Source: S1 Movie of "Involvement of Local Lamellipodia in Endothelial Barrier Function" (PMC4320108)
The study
The authors film the actin cytoskeleton and cell junctions in living cultured human umbilical vein endothelial cells (HUVEC), and compare what they see with measurements of how well the cell layer works as a barrier, with and without drugs that change that barrier.

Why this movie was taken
It is the baseline recording, before any drug is added; the same cells are treated in the next movie. The HUVEC are in a confluent monolayer and were transfected with GFP-tagged beta-actin, which joins the cells' own actin; brighter means more GFP-actin. Not every transfected cell expresses it, and levels vary between cells. Single panel, greyscale, widefield fluorescence, at 37°C with slow flow of albumin salt solution. The label reads "Baseline" and the printed clock runs from 0.00 to 59.50 min, 120 frames, so about 0.5 min apart. Brightness and contrast were adjusted for display; GFP can fade during long recordings. Objective for this movie and scale are not given.

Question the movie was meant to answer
How is actin arranged in untreated confluent endothelial cells, and does it change over an hour, at the cell edges or inside the cells?

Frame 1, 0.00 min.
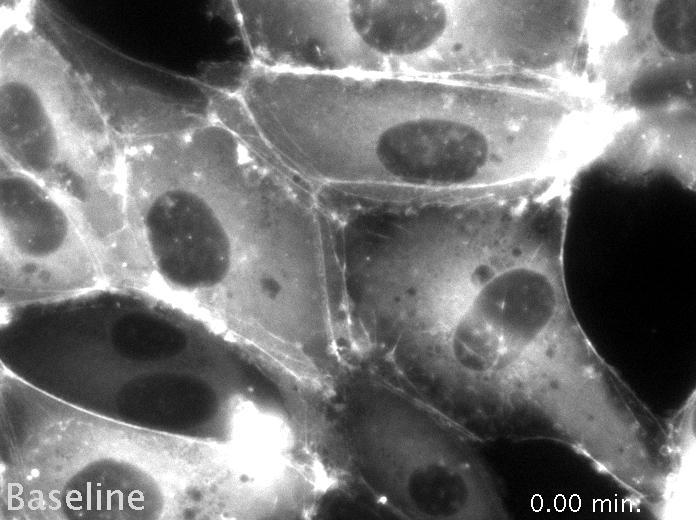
Endothelial cells line vessels as a sheet one cell thick, and the barrier depends on how tightly neighbours hold together. In endothelium generally, VE-cadherin junctions are coupled through catenins to cortical actin. Rac1-driven Arp2/3 branching pushes membrane across borders and helps keep them closed, while RhoA-driven myosin tension in bundles can steady junctions or pull them apart. This recording asks how much of that activity runs unprovoked, and sets the reference for the drug to come.

At the start, the confluent HUVEC keep most of their visible filaments at the periphery. GFP-actin concentrates in bundles along the borders, in places as two parallel strands, probably one from each neighbour, that meet at multicellular corners. The cell interiors hold few obvious stress fibres; their diffuse signal is probably largely unpolymerised actin, largely excluded from the nuclei. Irregular, intense patches at several borders and corners could be ruffles or overlapping lamellipodia, but the largest are saturated and widefield adds up thickness, so one frame cannot tell. Expression differs between cells, including a dim binucleate one, so the black areas are probably untransfected neighbours rather than gaps, though actin alone cannot prove it. Whether these edges are protruding or static needs the later frames.

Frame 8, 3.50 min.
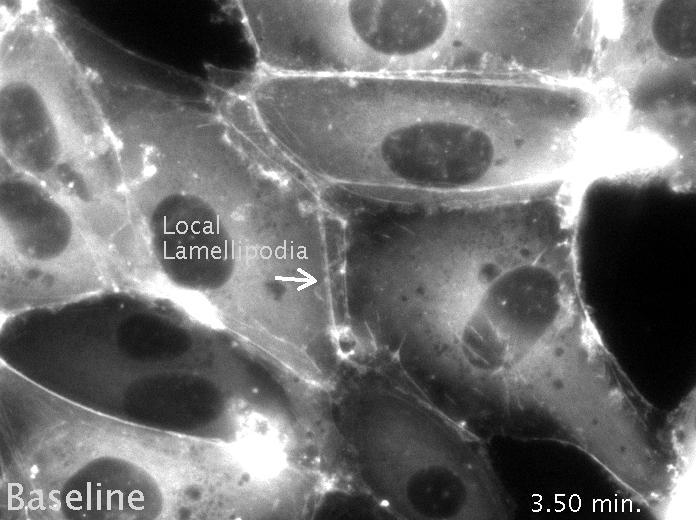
The endothelial edges are remodelling without any added drug, in local patches that change within minutes while the peripheral bundles largely persist. The intense GFP-actin patch at the upper-right multicellular corner spreads outward over about two minutes. From roughly 2 min the cell beside the right-hand dark area builds irregular actin-rich folds along its edge, and that edge begins to move outward faster than the cell's own drift. Patches on the left-hand borders and beside the dim binucleate cell reshape or thin. This favours ruffles or lamellipodia over fixed actin deposits, although the saturated patches cannot reveal how much actin was added.

Beside the oblique border, separate actin patches join into a ruffled band by 2 to 2.5 min, which breaks up by about 3.5 min. Along the central border, which the authors label "Local Lamellipodia", actin between the two strands brightens around 1.5 to 2.5 min and then weakens, fitting a brief protrusion. Probably Rac1 and Arp2/3 assemble branched actin at both sites, letting membrane overlap and renew contacts; folding or thickening could look similar. The cell interiors change little, and no widespread stress fibres form, so the activity is mainly peripheral.

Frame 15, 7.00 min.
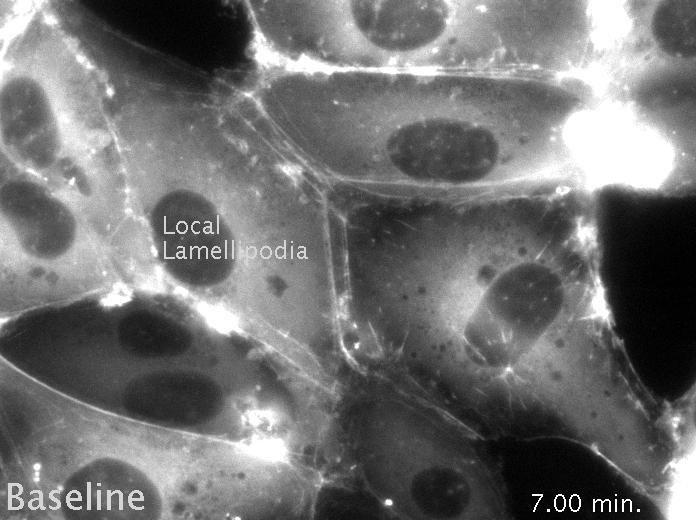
The cell beside the right-hand dark area now clearly pushes its edge forward, so the folds noted earlier were part of real protrusion. The advance that began near 2 min continues throughout, and by 7 min it has carried the edge about a third of the nucleus's length beyond the cell's slight drift, with intense actin folds just behind a thin, fainter front. This fits a lamellipodium driven by Arp2/3-branched actin, with ruffles where membrane lifts and folds back. If the dark area is an untransfected neighbour, the sheet is probably sliding over or under it, widening their overlap.

The interior of the cell left of the oblique border also assembles actin. A small ring appears beside its nucleus at 4 min, spreads into speckles by 5 min, then forms loops toward the corner where the oblique and central borders meet and is nearly gone by 7 min. This could be cortical actin assembly or a ruffle on the cell's surface, and widefield cannot say which.

The upper border gains actin and a new patch forms at a corner of the dim binucleate cell. The central border's strands draw closer, consistent with the local protrusion ending. A small star of filaments forms near the nucleus of the protruding cell, of unknown function.

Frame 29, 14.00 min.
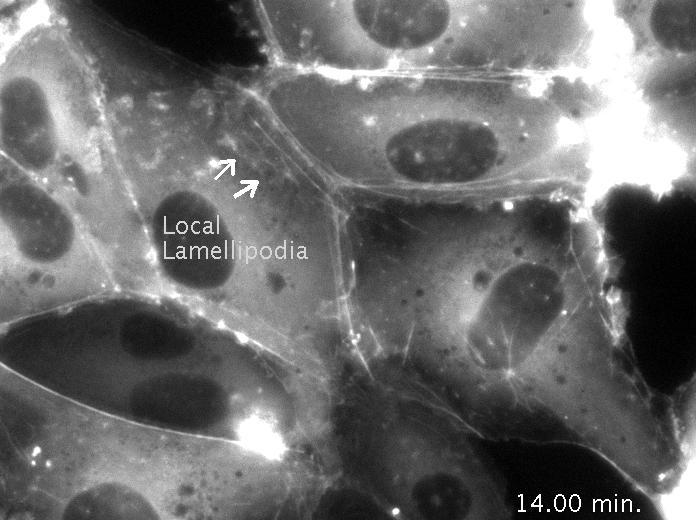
The endothelial cell left of the oblique border fires a large burst of actin inside itself while its borders keep making short-lived protrusions. Speckles appear in mid-cell at 9.5 min, form an arc by 10.5 min and open into a wide ring at 11 to 12 min. As the ring reaches the left border, that border flares (12 to 12.5 min), and the ring then breaks into scattered specks by 14 min. A front that travels away from any edge and leaves a cleared centre fits a wave of branched actin with disassembly behind it. In fibroblasts and other cells such waves on the lower membrane contain Arp2/3 (PMC3206032), but here the cortical surface is unknown.

At the lower central border a small fan of GFP-actin spreads over the pale cell by about 8 min and has largely faded by 10.5 min, as the corner below briefly flares. Beside the oblique border, a separate band appears by 9.5 min, is strongest near 10.5 to 11.5 min, breaks into clumps and is nearly gone by 13 to 14 min, while the bundles there stay put. Endothelial junctional lamellipodia elsewhere also live about five minutes (PMC7815704). Whether a neighbour's lamellipodium or the cell's own ruffle forms the band is unresolved.

The right-hand cell's advance slows, sending out ragged lobes by 13.5 min. No widespread stress fibres form.

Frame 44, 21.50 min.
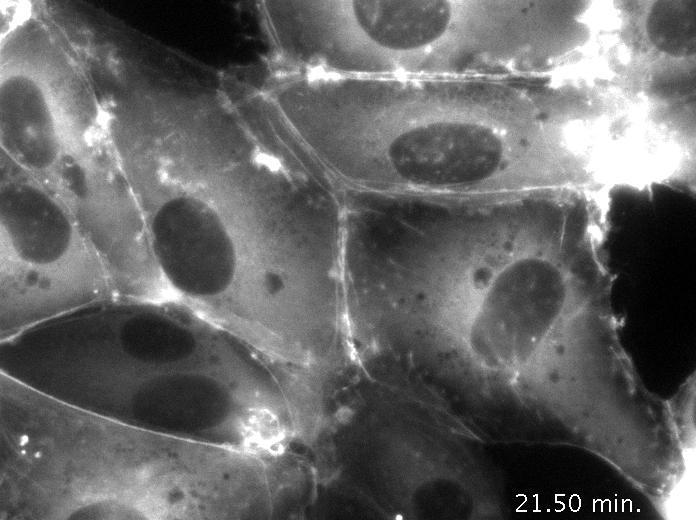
Protrusion resumes beside the oblique border, at the site that was quiet by 14 min. Actin clumps reappear by 15 min, form a band by 16.5 min and resolve by 19 to 20 min into a narrow, spiky margin parallel to the border bundles, with a bright fold on it from 20.5 to 21.5 min. A margin set off from intact bundles favours the edge of an overlapping lamellipodium, probably rebuilt by repeated Rac1–Arp2/3 activation, though which cell owns it is unresolved.

The interior of the cell left of that border fires again. A speckled patch appears at 16.5 to 17 min, is conspicuous at 18 min, then shifts toward the nucleus and fades to an arc. Arising in the same region about seven minutes after the previous burst began, it favours recurrent cortical assembly, although a dorsal ruffle carried rearward could also move this way.

The cell beside the right-hand dark area reaches its furthest at about 15 min and then draws back its ragged lobes, losing about a third of the ground gained by 21.5 min. Its filament star weakens. The left border flares again at 21 min, the dim cell's corner patch opens into looped folds, and the upper-right corner's patch breaks up, supporting ruffles over fixed deposits.

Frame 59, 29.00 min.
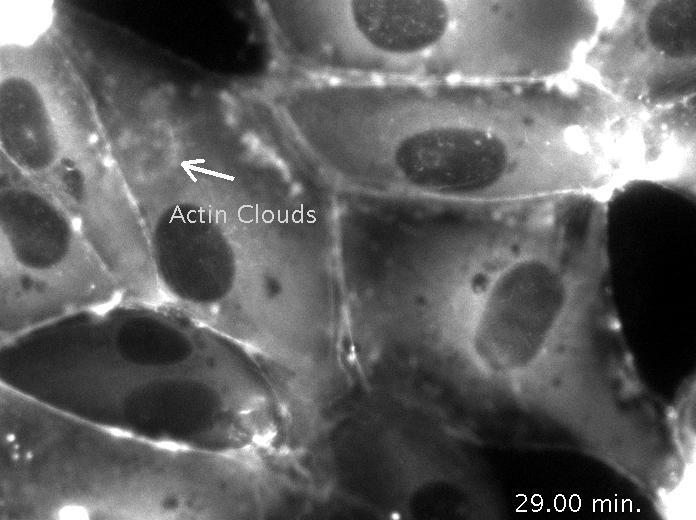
The endothelial interior keeps firing bursts of actin assembly, which the authors now label "Actin Clouds". In the cell between the left and oblique borders, the patch near the nucleus disperses into speckles by 23 min and fades by 24 min. A separate cloud forms near the left border at 24.5 to 25 min and opens into a rough ring by 26.5 min. Its front turns jagged at 27 to 27.5 min, re-forms as a second ring slightly deeper in the cell at 28.5 min and pales by 29 min. A ring that forms away from the old patch suggests a travelling zone of Arp2/3-branched assembly with disassembly behind it. A dorsal ruffle is less likely, although widefield cannot separate upper from lower cortex. The left border flares beside the cloud at 27 to 27.5 min, so border and interior assembly may influence each other.

Beside the oblique border, the fold vanishes by 24 min and a clumpy band rebuilds by 29 min, so protrusion there recurs. The dim cell's loops collapse and the upper-right corner patch shrinks and breaks up, again fitting ruffles. At the upper-left corner a smooth, saturated body appears between 22 and 23 min and stays, probably a rounded cell lying over the corner. Peripheral bundles persist; their softer filaments partly reflect defocus, so they are weak evidence for actin loss.

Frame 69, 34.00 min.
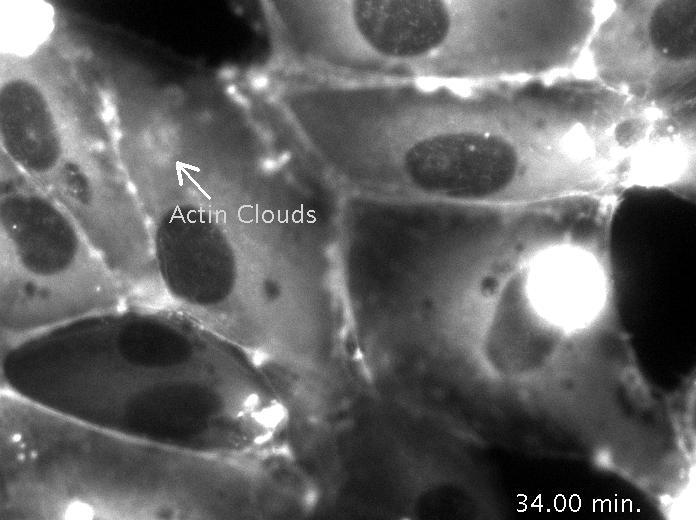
The endothelial cell between the left and oblique borders assembles another actin cloud where the last one died. The earlier ring fades by about 31 min, the area is quiet to about 32 min, and a pale cloud returns by 33 to 34 min. Recurrence there suggests an excitable cortex, probably cycling between Rac1–Arp2/3 assembly, disassembly and recovery.

The borders cycle too. The oblique-border band is strongest near 31.5 min, then fragments, while the upper border gains scalloped actin lobes from 32.5 min and the left border becomes thicker and beaded. These fit lamellipodia restarting independently, although beading alone could be local clumping. As the upper-right corner patch shrinks, a rounded actin-poor compartment with a bright rim shows within it; ruffles closing into macropinosomes could produce this, but so could an existing vacuole being uncovered.

The intense sphere over one nucleus is just entering the field beyond the right-hand dark area at 33.5 min, and a similar body streaks past below at 32 min. Both are probably detached cells or fragments carried by the flow, not actin assembly by the cells beneath.

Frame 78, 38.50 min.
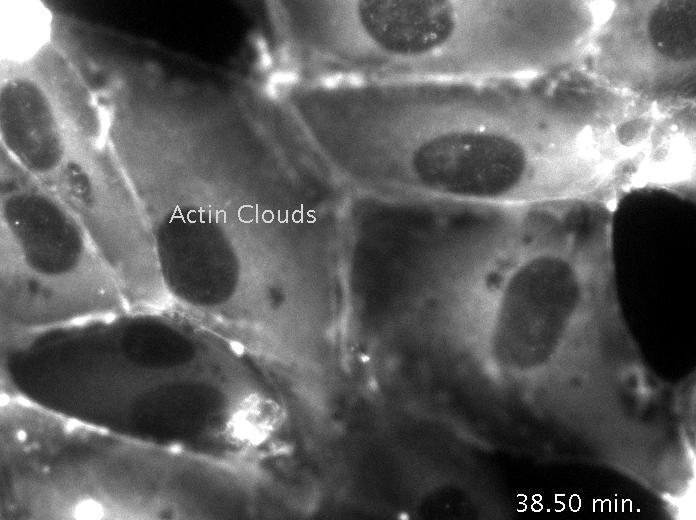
The endothelial cell between the left and oblique borders completes another actin-cloud cycle. The pale cloud opens into a ring by 35 min, is clearest at 35.5, and breaks up by 37 min, leaving specks nearer the edge facing the dark area; by 38.5 min the cortex is nearly uniform. This cloud began about eight minutes after the last one did, so recurrence here strengthens the idea of an excitable cortex, with Arp2/3 assembly probably followed by a refractory phase. The left border flares where the ring meets it at 35.5 to 36 min, as it did beside earlier rings, then keeps one thick upper clump.

Other borders subside. The oblique-border band disperses by about 36 min and the central clumps thin, exposing slender bundles, often paired. Lamellipodial actin thus turns over on top of a longer-lived junctional scaffold. Meanwhile actin builds at the upper border's end beside the dark area, and the dim cell's patch compacts, then reopens into loops.

Since about 29 min the nuclei of the two cells to the right of the oblique and central borders have moved toward the right-hand dark area, while the cloud cell's has hardly moved, so the sheet is slowly shearing with contacts intact.

In the upper-right corner, the first rimmed compartment persists and others emerge as the patch thins, fitting macropinosomes or uncovered vacuoles. The sphere crosses the monolayer and is gone by 35.5 min, confirming a passing object.

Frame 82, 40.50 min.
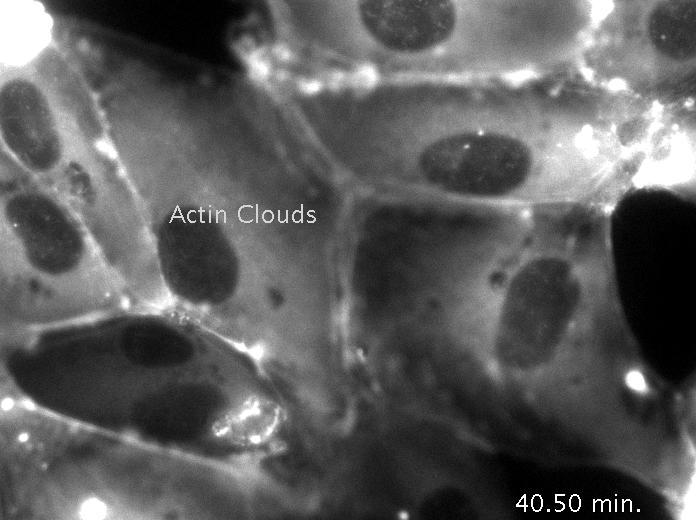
The actin-cloud cell stays in its quiet phase: apart from a faint, short-lived haze around 40 min, no new ring forms between the left and oblique borders. A pause after the last burst fits a refractory cortex, although two minutes is too short to test that.

Actin activity is now mostly at the margins. At the upper border's end, GFP-actin intensifies by 39.5 min, then opens into looped folds beside the dark area while the border itself becomes lumpy, probably a lamellipodium lifting into ruffles. The left border redistributes its actin, as its thick upper clump thins and a compact one strengthens further down the persisting bundle. The dim cell's patch opens into a rimmed loop, and a hooked fold forms at the central border's lower end by 40 min.

Near the right-hand dark area, a small ring of actin brightens steadily from 39 to 40 min and is replaced at the same spot by an intense oval body at 40.5 min. Brightening before the change makes a ruffle or macropinocytic cup closing there more likely than a drifting fragment landing by chance, but neither is proved.

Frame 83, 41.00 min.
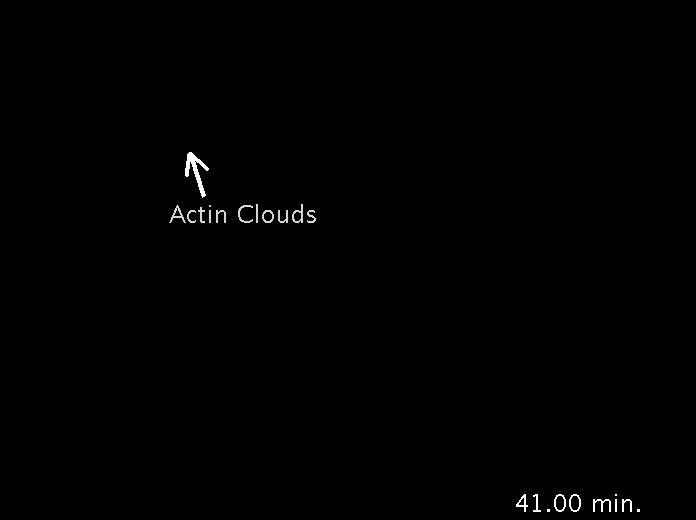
The endothelial cells cannot be followed at this time point, because the whole field loses its GFP signal at once, almost certainly through a missed exposure or closed shutter rather than anything the cells did. Even complete filament disassembly would leave GFP-actin monomers glowing in the cytoplasm, and neither bleaching nor detachment would plausibly erase every cell, saturated patches included, within half a minute.

The actin-cloud cell's quiet phase is therefore neither extended nor ended by this frame. The authors' arrow now points into that cell, between the left and oblique borders, which suggests they see cloud activity there around this time, but no actin is visible to confirm it. The last two clouds began about eight and a half minutes apart, near 24.5 and 33 min, so a regular cycle would start another at about 41 to 42 min and open it into a ring a couple of minutes later. The borders' state also has to be judged from the next readable frame.

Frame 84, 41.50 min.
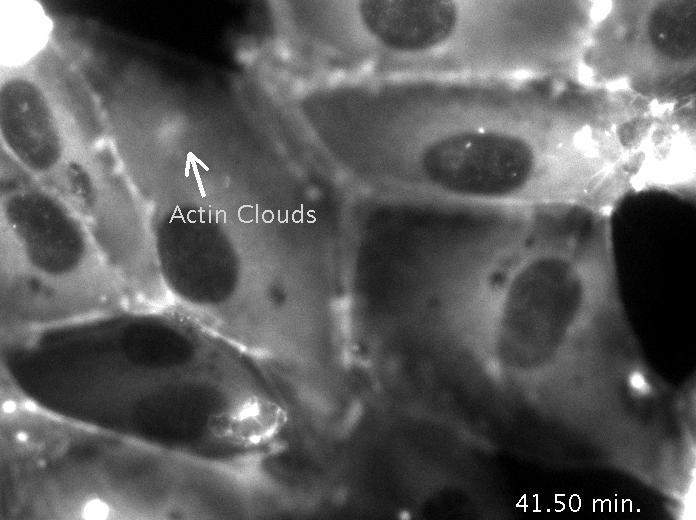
The endothelial cells return with their GFP-actin pattern intact, confirming that the blank frame was a lost exposure rather than actin loss. The actin-cloud cell now carries a small pale patch between the left and oblique borders, at the arrow tip and near the earlier clouds. It is probably the start of another burst of branched assembly, with the faint haze near 40 min perhaps its first sign. Onsets near 24.5, 33 and now 41.5 min are about eight and a half minutes apart, so this cloud fits a recurring cycle if it goes on to open into a ring.

The borders keep their long-lived scaffold: paired strands persist along the oblique border, which carries no broad band. In the upper-right corner, several rimmed, actin-poor compartments remain within the patch, so they outlast individual ruffles, but macropinosomes and uncovered vacuoles both remain possible. The oval body near the right-hand dark area also persists where the ring had been, so it was not a single-frame passer-by.

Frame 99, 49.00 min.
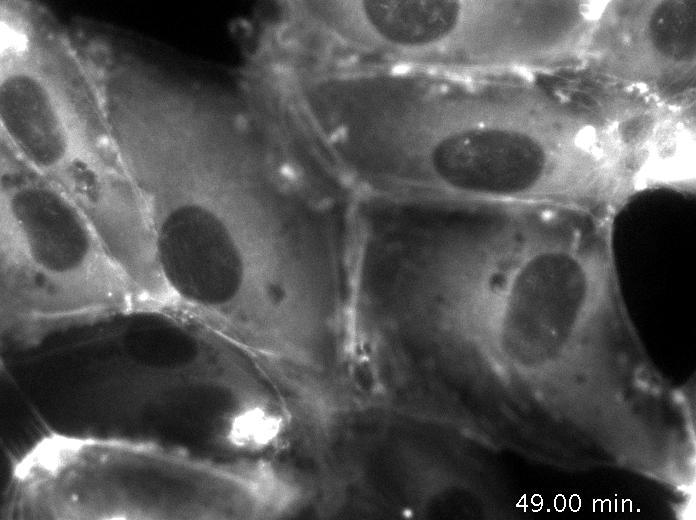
One endothelial cell now loosens from its neighbours without any drug, a larger change than the protrusions so far. From about 45 min the cell below the dim binucleate one draws back its left corner, leaving thin actin strands, probably retraction fibres, across a widening black space. The withdrawal speeds up after 48.5 min, and by 49 min the corner has shortened into an intense actin mass, fitting RhoA–myosin contraction. The space may be a real gap, or a dim neighbour may lie beneath. The dim cell's upper margin also turns scalloped, with a darker strip beside it, perhaps reduced overlap, while its loops compact.

The actin-cloud cell fulfils the prediction: the patch opens into a ring by 42.5 to 43 min, spreads toward the edge facing the dark area at 44, breaks into arcs at 45 and is gone by 46.5. Cloud onsets about eight and a half minutes apart support a recurring excitable cycle. Beside the oblique border, a fold brightens at 45 to 46 min, rounds into a spot and weakens.

The oval body near the right-hand dark area dims by 44.5 min and reopens into small loops by 49 min, as expected of the cell's own ruffle rather than a stray fragment. The smooth saturated body leaves the upper-left corner between 43.5 and 45 min, exposing an intact border. A dark, filament-crossed patch opens near the upper border's right end.

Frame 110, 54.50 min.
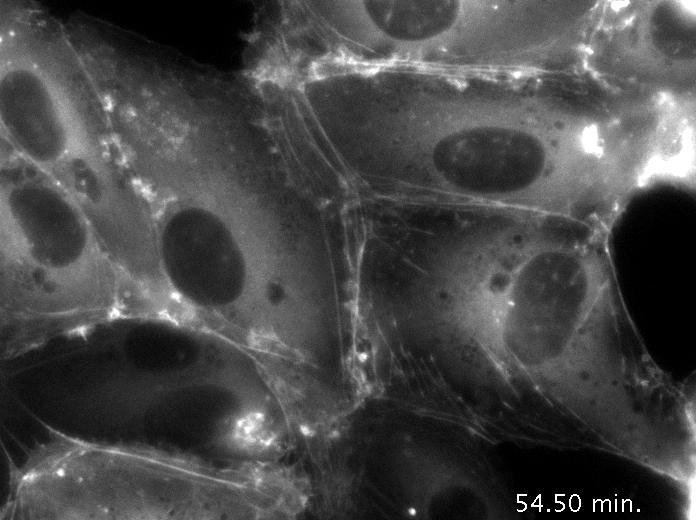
The retracting endothelial cell withdraws further before it stops. Its corner keeps moving inward from 49 to about 52 min, roughly as far again as before 49 min, and then holds its place. The focus is lost at 51 min and resettles by 52 min, probably nearer the substrate. The intense corner then resolves into a slender edge bundle with fine spikes and thin strands into the black space. My reading of its bright mass as RhoA–myosin contraction is therefore less secure, because out-of-focus thickness contributed; whether the cell is reattaching cannot be told.

The same focus shows that the cells have more basal filaments than my notes implied. Short parallel bundles sharpen in the cell beside the right-hand dark area and slender strands along most borders. They were already partly visible from 48.5 to 50.5 min, so these are probably existing stress fibres and junctional bundles, not sudden RhoA-driven assembly.

The actin-cloud cell fires again: arcs near the edge facing the dark area at 52 min become speckles somewhat deeper by 53.5 and thin by 54.5. This comes nine to ten minutes after the last ring, although defocus hides its onset.

The upper border thickens with lumpy fringes from 53.5 min, probably renewed lamellipodia, while a bright fringe along the dim cell's upper margin at 52 min subsides by 53.5.

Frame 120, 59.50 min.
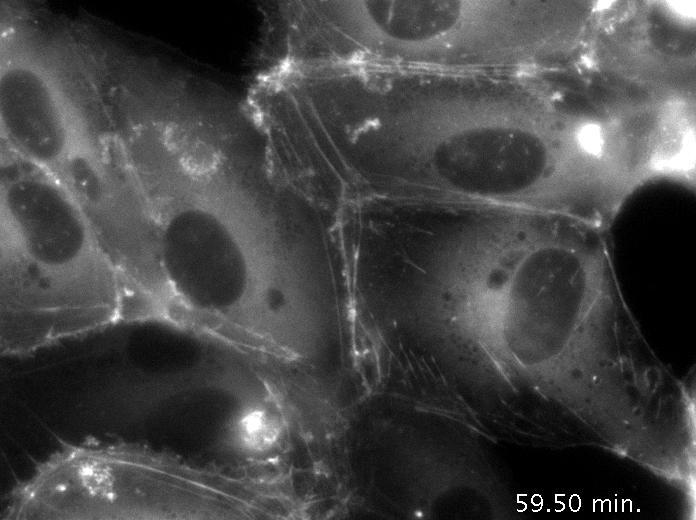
The endothelial monolayer ends the hour still remodelling its edges, without drug. Along the oblique border, a ruffled margin sharpens to the left of the intact bundles, throws a short fold over the actin-cloud cell at 57 min and loses it by 58 min. By 59.5 min it is continuous with a beaded front at the corner facing the dark area. The neighbour on the right therefore probably owns this overlapping lamellipodium, which I had left unresolved.

The actin-cloud cell never goes fully quiet: its haze persists, strengthens at 57 to 58 min and becomes a crescent nearer the nucleus by 59.5 min. The crescent roughly fits the earlier interval, but without a clear pause the refractory cycle looks less regular. Smaller clusters arise inside the upper-right neighbour and the retracting cell, so interior assembly is not confined to one cell.

The retracting cell now extends a scalloped fringe beyond its edge bundle, suggesting that protrusion has resumed; resealing is not shown. The left border's clumps disperse, exposing persistent strands.

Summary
Endothelial cells hold a monolayer together by anchoring peripheral actin to junctions while pushing thin protrusions across shared borders. Here, persistent border bundles, often paired, formed the scaffold, and protrusive actin came and went on it within minutes. A fan spread and faded at the central border (8–10.5 min), and a ruffled margin beside the oblique border rose and fell repeatedly (near 2, 11, 21, 31, 46 and 57 min, and again at 59.5). The cell beside the right-hand dark area advanced its edge from about 2 to 15 min, fast until 7 min, then drew back about a third of the gain.

One cell interior fired recurrent actin clouds through the whole hour: bursts at 4–6 and 17–23 min, rings at 11–12, 26.5–28.5, 35.5 and 43 min, arcs at 52 min and a less regular crescent by 59.5 min. From about 45 to 52 min a lower cell drew back its corner, leaving thin strands, and later extended a scalloped fringe. Rac1–Arp2/3 assembly probably drives protrusions and clouds, and myosin may drive retraction, but neither was tested here. In companion recordings, edge activity fell after blebbistatin, more than with its inactive form, so myosin II probably supports protrusion too; the Rac1 inhibitor NSC23766 left bright, moving edges, so Rac1 dependence is not settled. The blank at 41 min was a lost exposure.

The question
The movie answers this partly. Untreated cells keep most visible actin in border bundles (0 min), with some short basal bundles that show only when focus is favourable (59.5 min). Actin changes throughout the hour: at edges as local, short-lived protrusions (2–14, 29–31.5 and 53.5–59.5 min), and inside cells as clouds (4–6, 9.5–14, 17–23, 25–29, 33–37, 41.5–46 and 52–59.5 min). Recurrence and different timing at different sites make these changes convincing. Small gains or losses of stress fibres are unclear, because focus shifts and saturation hide them, but nothing resembles the fibres that fill these same cells within about 12 min of thrombin in the next movie. Elsewhere, endothelial junctional lamellipodia overlap neighbours and form new VE-cadherin contacts (PMC7815704). Without a junction marker or resistance trace, this movie cannot show whether protrusions close gaps or support the barrier.

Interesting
1. Clouds recurred in one cell, starting about 5 to 8.5 minutes apart and usually opening into rings. The interval lengthened over the first 40 minutes. The neighbouring left border flared as rings reached it (12.5, 27 and 35.5 min), though it also flared at other times. This could mean an excitable cortex with a refractory phase. I am fairly sure of the recurrence but not of a fixed period or of the coupling. TIRF of actin with an Arp2/3 marker, then CK-666, would test mechanism and cortical surface.

2. One cell retracted without drug while its neighbours mostly stayed in place, then showed a fringe. This could be spontaneous loosening and repair. Retraction is clear; a true gap and resealing are uncertain. VE-cadherin and membrane labels, a myosin-activity sensor and a ROCK inhibitor would help.

3. Rimmed, actin-poor compartments appeared in the upper-right corner as its patch thinned (34–41.5 min), and beside the right-hand dark area a small actin ring closed into an intense oval at 40.5 min and later reopened. Ruffles may have closed into macropinosomes, or existing vacuoles were uncovered. Confidence is low. Fluorescent dextran uptake with confocal sections, with and without EIPA, would distinguish these.

